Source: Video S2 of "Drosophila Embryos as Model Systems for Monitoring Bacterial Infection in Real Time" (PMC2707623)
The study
The authors inject bacteria or a purified bacterial toxin into living stage 15 Drosophila embryos and use time-lapse confocal microscopy to follow the hemocytes, the macrophage-like blood cells of the embryo.

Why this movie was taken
It sets side by side embryos given two kinds of bacteria. Left panel (labelled E.coli): injected with non-pathogenic E. coli. Right panel (labelled Photorhabdus): injected with the insect pathogen Photorhabdus asymbiotica (10^7 cfu/ml suspension). Hemocytes are red: they express RFP, given as RFP-moesin, a reporter of actin, in the legend to the matching figure. The bacteria carry GFP and are described as yellow in the movie. The methods give four optical slices every 120 s with a 63× objective. The caption gives 40 min in total, both panels playing at the same speed (7 frames per second); the legend to the matching figure gives 60 min for the Photorhabdus movie. No clock or scale bar is visible in the frames, and the delay between injection and the first frame is not stated.

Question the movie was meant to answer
How do the hemocytes behave, in shape, movement and contact with bacteria, after injection of each kind of bacteria, and does this differ between the two?

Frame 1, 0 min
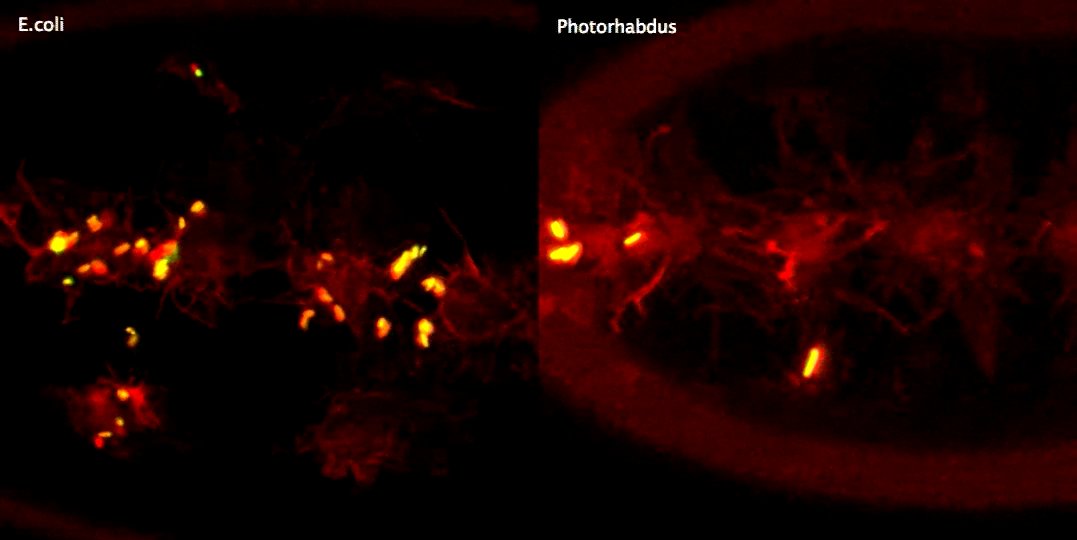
The embryo's macrophages, the hemocytes, are spread along what is probably the ventral midline, and in both embryos they are flattened and branched, the form of cells equipped to crawl. Hemocytes line up along the ventral midline by the end of stage 13, then become more motile and spread sideways over the nerve cord [PMC2830251]. Actin polymerisation drives their broad lamellae and thin protrusions, and the same machinery wraps membrane around a bacterium to engulf it. RFP-moesin binds filamentous actin, so it outlines these structures, while GFP marks the bacteria. The experiment asks whether a pathogen disturbs this machinery where harmless E. coli do not; P. asymbiotica carries a gene like mcf1, whose toxin destroys insect phagocytes [PMC2717986].

In the E. coli embryo, hemocytes have already gathered many bacteria: clumps lie over or against the midline cells, and a spread cell away from the midline carries several. Bacteria in cell-free space also show in both channels, so mixed signal does not report uptake; only position and movement with a cell can. In the Photorhabdus embryo, hemocytes extend long, branched processes, but only a few bright rods are visible, mostly toward one end. Contact with bacteria therefore starts unequal, and the unknown delay since injection may contribute. Movement cannot yet be judged.

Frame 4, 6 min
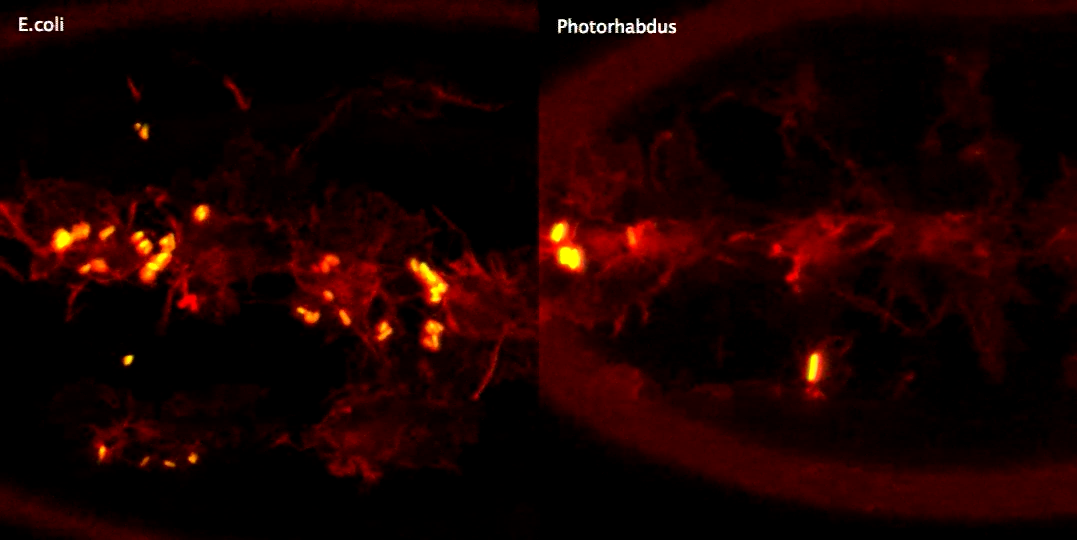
The hemocytes facing E. coli are remodelling their actin within minutes while keeping hold of their bacteria. The lateral cell shows this best: it rounds up by 2 min behind a thick crescent of RFP-moesin, then shifts away from the midline and flattens into a thin, elongated sheet, its bacteria now strung out along it. Because this cargo travels and rearranges with the cell, it is probably engulfed, or at least firmly bound. Midline cells stay largely in place but extend and retract processes; one sweeps out, curls and ends as a compact actin knot.

In the Photorhabdus embryo, hemocyte bodies barely change position. A branched process and a rod near it fade together by 6 min, so the focal plane is probably leaving them rather than the cell retracting or the rod being lost. The bacteria themselves move: before it fades, the rod beside RFP swings round by tens of degrees, and the lateral rod, with fine processes around it from the start, turns by about 10°. They seem held but free to pivot; P. asymbiotica sticks to the surface of another insect's hemocytes without entering them [PMC2717986]. Hemocytes here seem less mobile, but six minutes cannot establish paralysis.

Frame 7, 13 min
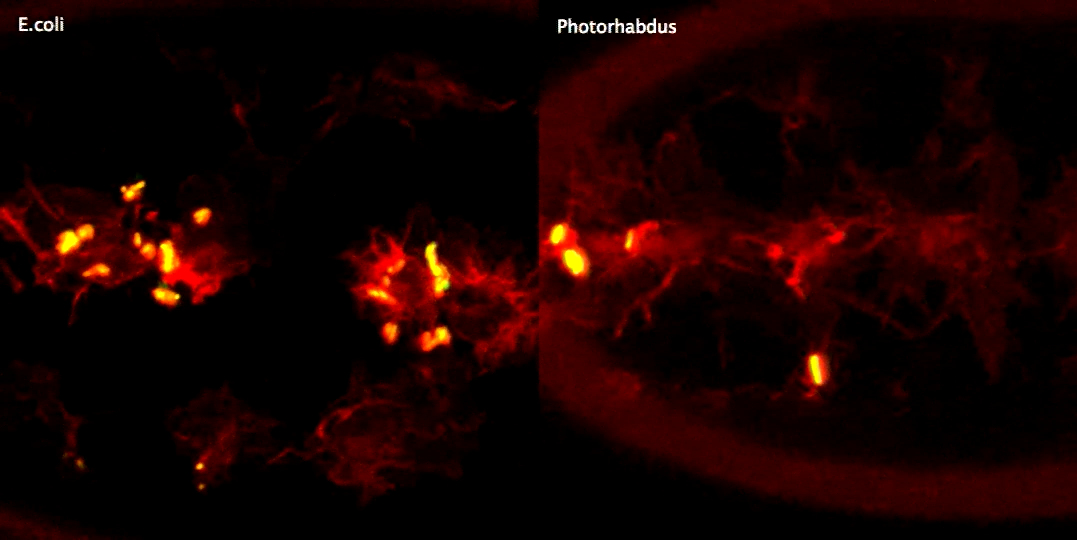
Two midline hemocytes in the E. coli embryo let go of each other and pull apart. At 8 min their sheets still overlap or nearly touch; by 11 min both are retracting and brightening with RFP-moesin, and by 13 min a wide cell-free gap separates them. One gathers into a spiky, compact cell and carries its bacteria along, so its bacterial load has not stopped movement. In dispersing hemocytes, colliding partners build a shared actin fibre and then retract together [PMC4398973]; the paired retraction here resembles that, though crowding of actin as the cells thicken may explain the brightness. The bacterial column at the other cell breaks in two with little change in total area, and a lone bacterium nearby disappears, either joining these clumps or leaving focus. The lateral sheet separates into two patches, each with bacteria, so the earlier "single cell" was probably two.

Hemocytes facing Photorhabdus stay put, bodies and branches alike. A branched process that faded by 8 to 11 min is back in the same place with the same fork at 13 min, and the nearby rod fades and returns in step, so both left and re-entered focus. The mobility contrast is stronger, but its cause remains open.

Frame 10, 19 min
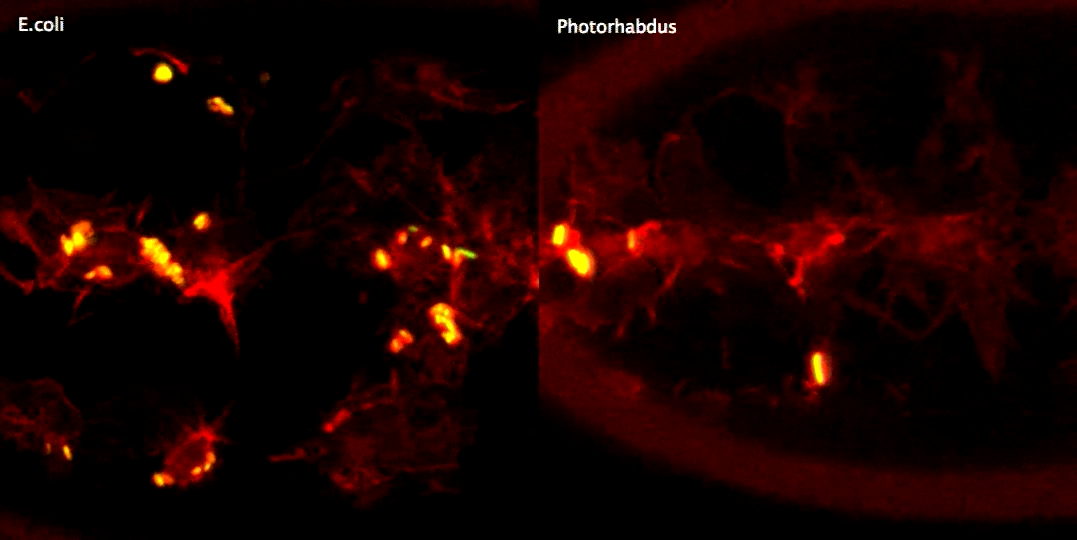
The retracted midline hemocytes in the E. coli embryo now recover and reach out again. One stays compact until 15 min, then sends out radial processes and by 19 min has flattened into a broad sheet. Its RFP-moesin dims as it spreads, which favours cell thickness as part of the earlier brightness. Its column of bacteria breaks up, and its cargo spreads into separate groups as the cell flattens. The other cell stays knotted until 17 min, then puts out long spikes back into the gap, so any repulsion was brief.

Nearer the embryo's side, a flat hemocyte rounds up and shows more bacteria along its rim, through capture or entry into focus. A clump leaves the midline with no detectable RFP around it, so drift in hemolymph is at least as likely as carriage by a cell too thin to see.

Hemocytes facing Photorhabdus keep their positions and branches: at 15 and 17 min, in sharp focus, the forked process looks as it did at the start, and it fades again by 19 min together with the nearby rod. The lateral rod stays held. Processes that persist unchanged suggest stalled turnover rather than actin collapse, but toxin action remains a guess.

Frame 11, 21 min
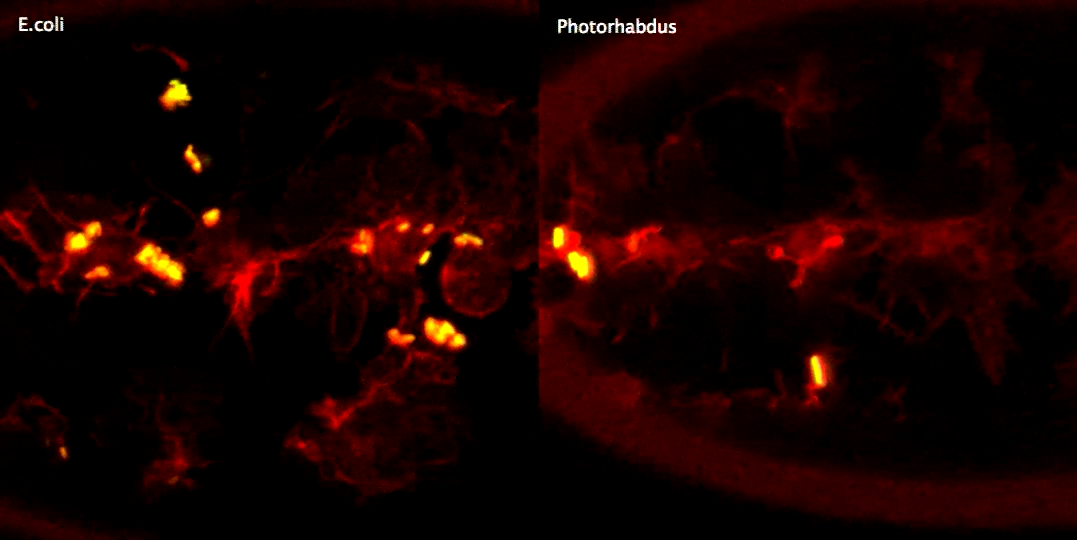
The two midline hemocytes in the E. coli embryo restore contact across the gap that opened by 13 min. One cell's long process now runs, as a continuous RFP-moesin strand, into the other's sheet, and the bacteria at that sheet's near edge gather into a tighter clump rimmed by RFP. Any repulsion was therefore temporary, although overlap in projection could mimic true contact. On the far side of the sheet a dark cleft opens beside a smooth, rimmed disc, probably a hemocyte rounding up or a newly spread lamella.

Two clumps that lay away from the midline both shift back toward it, and one becomes lobed. No RFP is detectable around them, so transport by a very thin hemocyte and drift in hemolymph both remain possible. The lateral cell with bacteria along its rim turns faint and its GFP nearly vanishes, more likely by leaving focus than by digestion within two minutes.

Hemocytes facing Photorhabdus keep the same bodies and positions; the lateral rod only tilts slightly. The forked process and the rod beside RFP are again faint together, as expected from a focus change.

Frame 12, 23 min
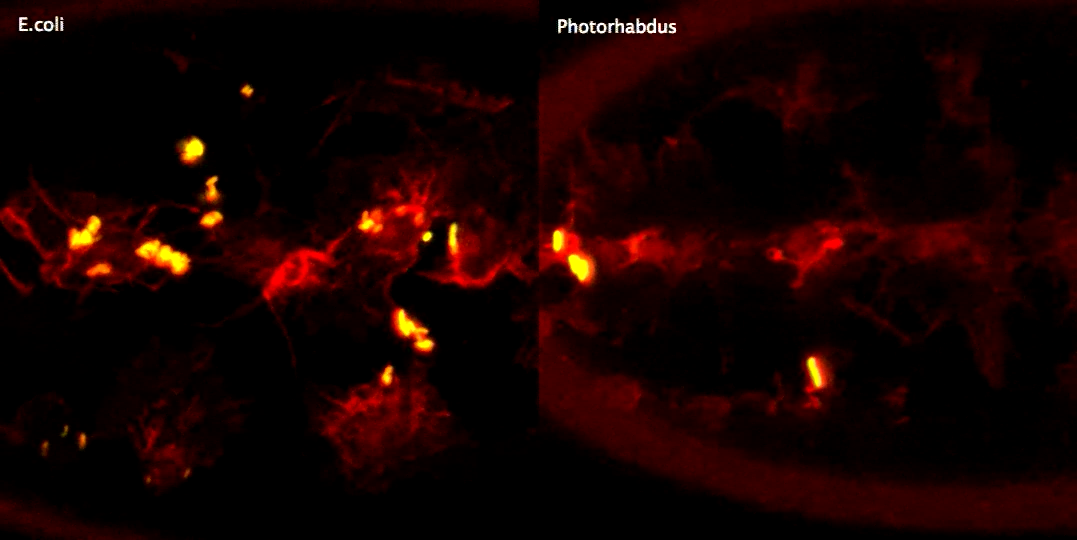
A midline hemocyte facing E. coli hauls its body toward the neighbour it had just touched. Its downward spikes give way to a compact, looped band of RFP-moesin lying closer to the neighbour, and the linking process shortens. Long threads trail behind, probably retraction fibres still anchored to the substrate. Actomyosin contraction along the process would explain this, though tension from the partner is possible. That partner brightens, draws its bacteria along an actin arc and raises radial ruffles, so contact is not simply repelling it. A thin thread also runs from the partner's sheet along the cleft to a large bacterial clump, probably tethering it.

Beyond the cleft, the rimmed disc gives way to a thick RFP band with a rod-shaped bacterium along one arm, suggesting rapid reshaping. On the opposite side of the midline, the two outlying clumps again approach it together. Their shared direction, with no RFP around them, fits a common flow as well as a hidden carrier. GFP specks reappear among the lateral cells, supporting a focus change over digestion.

Hemocytes facing Photorhabdus hold their positions; their fine branches and the rod near them stay faint together, out of focus.

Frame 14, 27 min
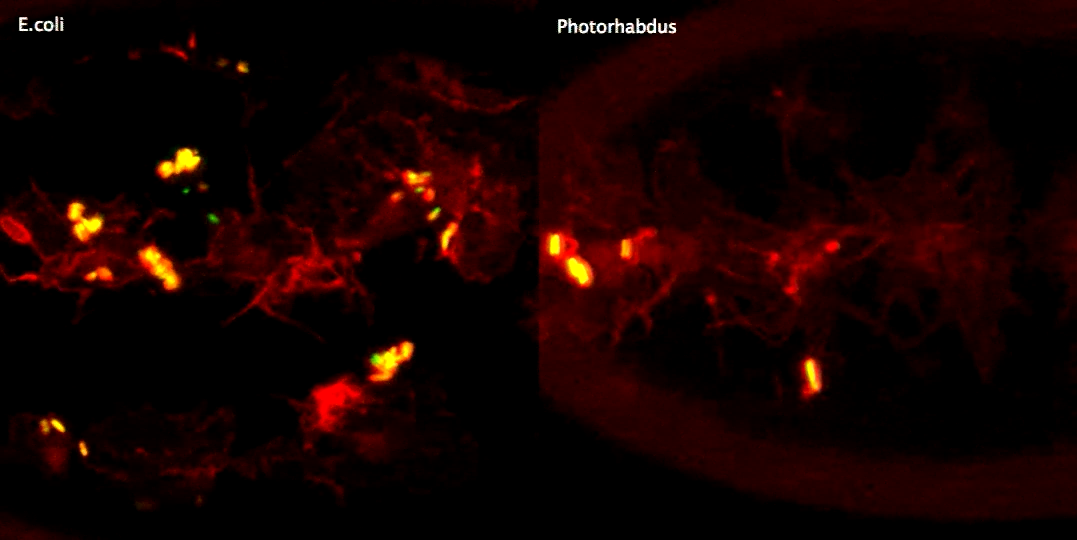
The contracted midline hemocyte facing E. coli spreads again instead of merging with its neighbour. Its tight band of RFP-moesin opens by 25 min into a branched, dimmer mesh with new spikes, while the long trailing threads shorten, so contraction lasted only minutes. Beyond the cleft, the thick actin band gives way to a thin rounded sheet, and its rod comes to lie beside the partner's bacteria.

A lateral hemocyte does the opposite: its broad mesh gathers into a dense actin knot, probably by actomyosin contraction. The large bacterial clump that a thread had joined to the midline sheet at 23 min loses that visible link by 25 min, moves away from the midline toward the knot and meets the small clump at its edge. It may be reeled in by an unseen process, or simply drift once released.

Hemocytes facing Photorhabdus keep their bodies and main branches in place. At 25 min focus returns: the forked process, the rod near it and other fine processes all reappear where they lay at the start, so the cells had not withdrawn them. A compact RFP-moesin spot now stands out on one thin process.

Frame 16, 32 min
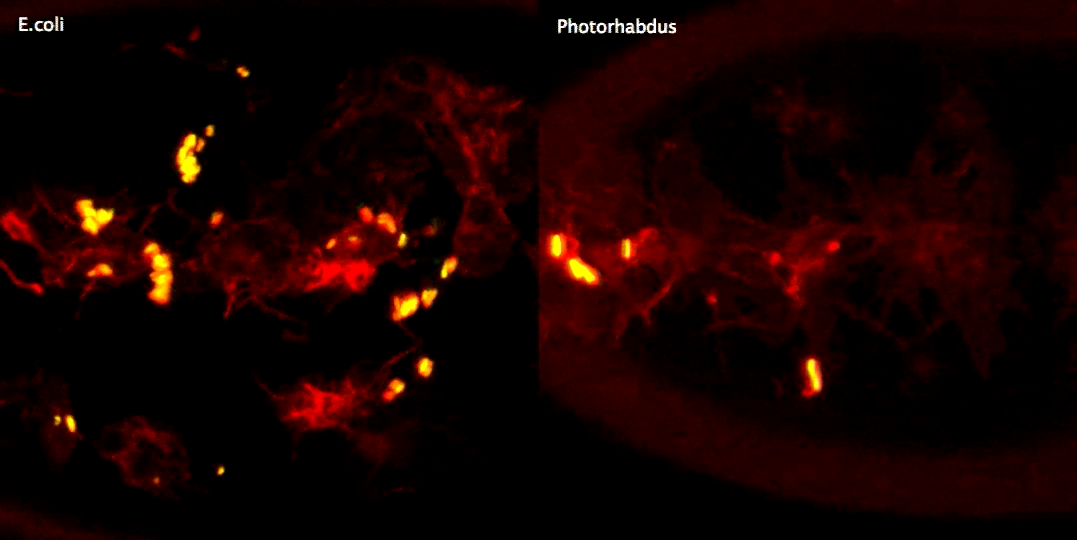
A midline hemocyte facing E. coli pulls away from the sheet beyond the cleft while keeping its link to its other neighbour. By 29 min it narrows into a body with an actin-rich rim, its bacteria gathered at the far end. By 32 min dense RFP-moesin fills the junction with the neighbour, probably through contraction or overlap, and the cargo spreads along its edge.

The lateral knot relaxes and sends a thin process toward the bacterial clump, which splits into a chain rather than being reeled in whole. By 32 min the process bends to reach one group. Pulling by hemocyte processes, or spreading of a thin cell carrying the bacteria, could separate them; the shared arc hints at an unseen cell margin.

Beside the midline, a bacterium showing only GFP at 27 min shows both signals by 29 min. GFP-only edges on other clumps, including clumps clear of cells, fade over the same interval, so this reports how the two channels were recorded, not capture.

Hemocytes facing Photorhabdus hold their bodies, fine branches and rods, now in steady focus, so their stillness is no longer confused with focal changes.

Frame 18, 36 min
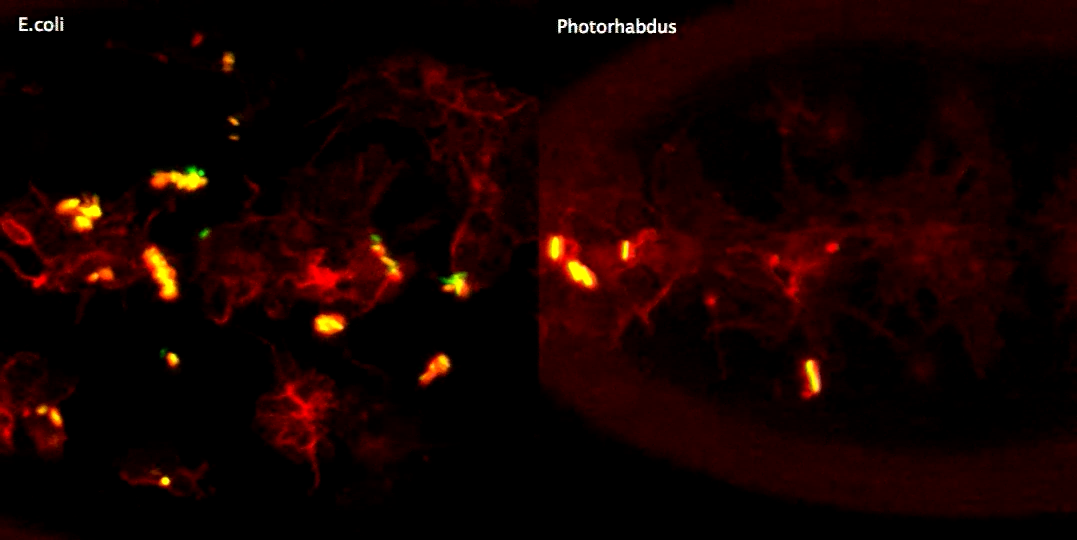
Hemocytes facing E. coli keep redistributing actin between contraction and spreading. At the midline junction, dense RFP-moesin loosens into streaks by 34 min, then leaves a compact core within a broader, dimmer sheet. Most of the visible cargo lines up along the sheet's far edge, moving with the reshaped cytoplasm or membrane. The lateral hemocyte withdraws its process from the bacterial chain by 34 min and raises a thick spike toward the midline; by 36 min it has opened into a radial fan.

The chain breaks into separate clumps: one slides under the midline sheet while others stay lateral. They did not follow the withdrawing process, which weakens the pulling explanation; thin hemocytes or flow could move them.

A small bacterium at the sheet's edge, probably the one seen at 32 min, again shows GFP alone, as do the edges of several clumps, some clear of any cell. So widespread a change comes from the recording, perhaps from bacteria moving between scans of the two channels, and not from release by a hemocyte.

Hemocytes facing Photorhabdus keep their bodies, branches and rods in place.

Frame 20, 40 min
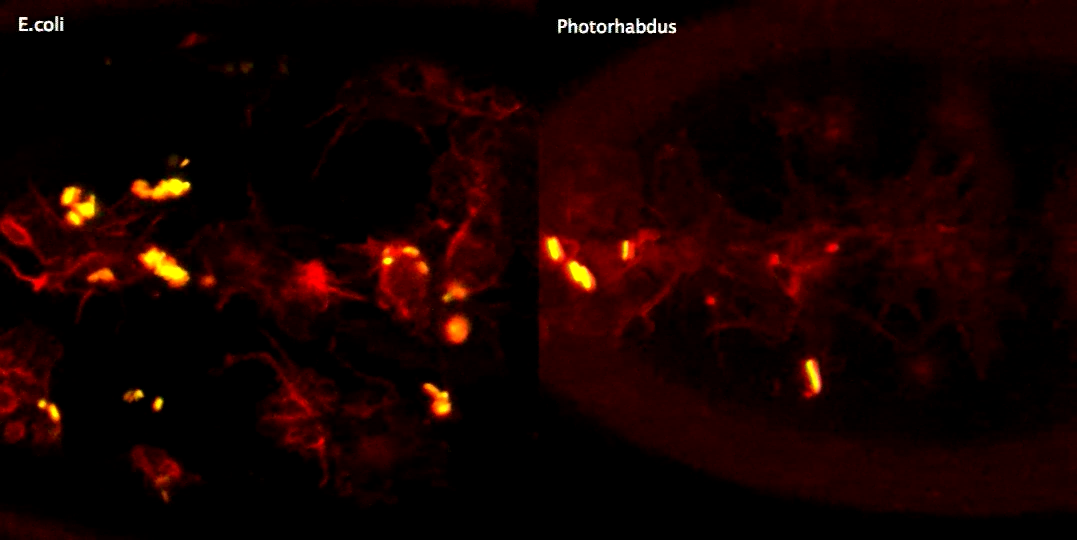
The midline hemocyte facing E. coli that carries most of the visible cargo draws away from its partner's actin core. By 38 min it rounds up with bacteria scattered across its face; by 40 min it is a smooth oval with an RFP-moesin rim and cargo along its upper edge. The core sends spikes into the new gap, so the broad sheet at 36 min was probably two overlapping cells.

The lateral fan polarises, extending long processes toward the midline as its body dims, as expected if it is spreading. The clump beneath the midline sheet vanishes by 38 min and a similar one appears beyond the oval cell. If it is the same clump, flow explains so large a jump better than crawling. GFP-only edges disappear across this embryo together, suggesting an imaging change, so RFP gain alone is weak evidence of capture.

Hemocytes facing Photorhabdus keep their bodies and branches throughout, supporting a motility block, though toxin action remains untested here.

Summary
Embryonic hemocytes explore, contact and engulf using actin that they continually build and contract. In the E. coli embryo, RFP-moesin shows this cycle throughout. Two midline hemocytes pull apart by 13 min, spread again by 19 min and restore apparent contact at 21 min. One contracts at 23 min and reopens by 27 min; by 40 min a cargo-bearing cell has rounded away from its partner's actin core. Lateral hemocytes also switch between knots, sheets and fans. Many bacteria lie on or in these cells and travel with them, so a load of bacteria does not stop movement. Other clumps shift with no RFP around them, by flow or on cells too thin to see. In the Photorhabdus embryo, hemocytes keep their bodies, main branches and even fine forks from 0 to 40 min. Fine processes and a nearby rod fade together around 8 and 21 to 23 min and return together in the same places, so focus, not retraction, explains those changes. The rods stay in place but pivot, mostly in the first 25 min. Losing motility while keeping branches suggests stalled remodelling, not wholesale actin collapse.

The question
Partly answered. The difference in behaviour is clear: hemocytes facing E. coli repeatedly change shape, move and carry bacteria (compare 0, 13, 23, 32 and 40 min), while those facing Photorhabdus remain branched and nearly stationary. After allowing for drift, the Photorhabdus image 15 min after the first still correlates with it at about 0.91, against 0.43 to 0.49 for E. coli; from 25 to 40 min the values are about 0.94 and 0.28. Contact also differs: many clumps associate with hemocytes in the E. coli embryo, but only a few rods are visible in the other. Engulfment is probable for E. coli cargo that moves with cells, but not proven: bacteria appear in both channels even in cell-free space, so overlap with RFP says nothing about uptake. One embryo per treatment, unequal bacterial numbers, unknown delay after injection and conflicting Photorhabdus durations limit the comparison. This movie cannot identify a toxin as the cause, and shows no clear onset of stalling. The study's other movies point to Mcf1: hemocytes given Mcf1-producing E. coli or purified Mcf1 hold their shapes, while those given heat-inactivated BSA keep crawling.

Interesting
1. Photorhabdus-embryo hemocytes without visible bacteria are as still as those beside rods. A secreted factor could act at a distance, and purified Mcf1 freezes hemocytes in a companion movie, while the BSA movie argues against injection alone. Unseen bacteria and poor embryo health remain possible here. Confidence is high in the observation, moderate in the cause. Test with filtered supernatant, toxin mutants and deeper stacks.

2. In that embryo, one RFP-moesin spot on a thin process is faint at 15 to 17 min, clear at 25 min and brightens further by 40 min in steady focus, while the nearby cell body dims slightly. Beads at process tips are visible by 13 min. Actin may be slowly gathering in stalled cells. The larger dimming at 25 min comes with a similar step in the body wall, so it reflects refocusing. Confidence is low to moderate. Test with photobleaching recovery of labelled actin and a membrane marker as reference.

3. The Photorhabdus rods pivot while the cells are still. The lateral rod turns by about 40° over the first 25 min, then holds its angle; the rod beside RFP swings round within the first 8 min or so and then settles. Rods may be loosely attached and later gripped, or the last hemocyte movements may be dying away; slow rotation of the embryo is an alternative. Confidence is moderate in the observation, low in the cause. Test with deeper, faster stacks and a membrane marker, starting at injection.

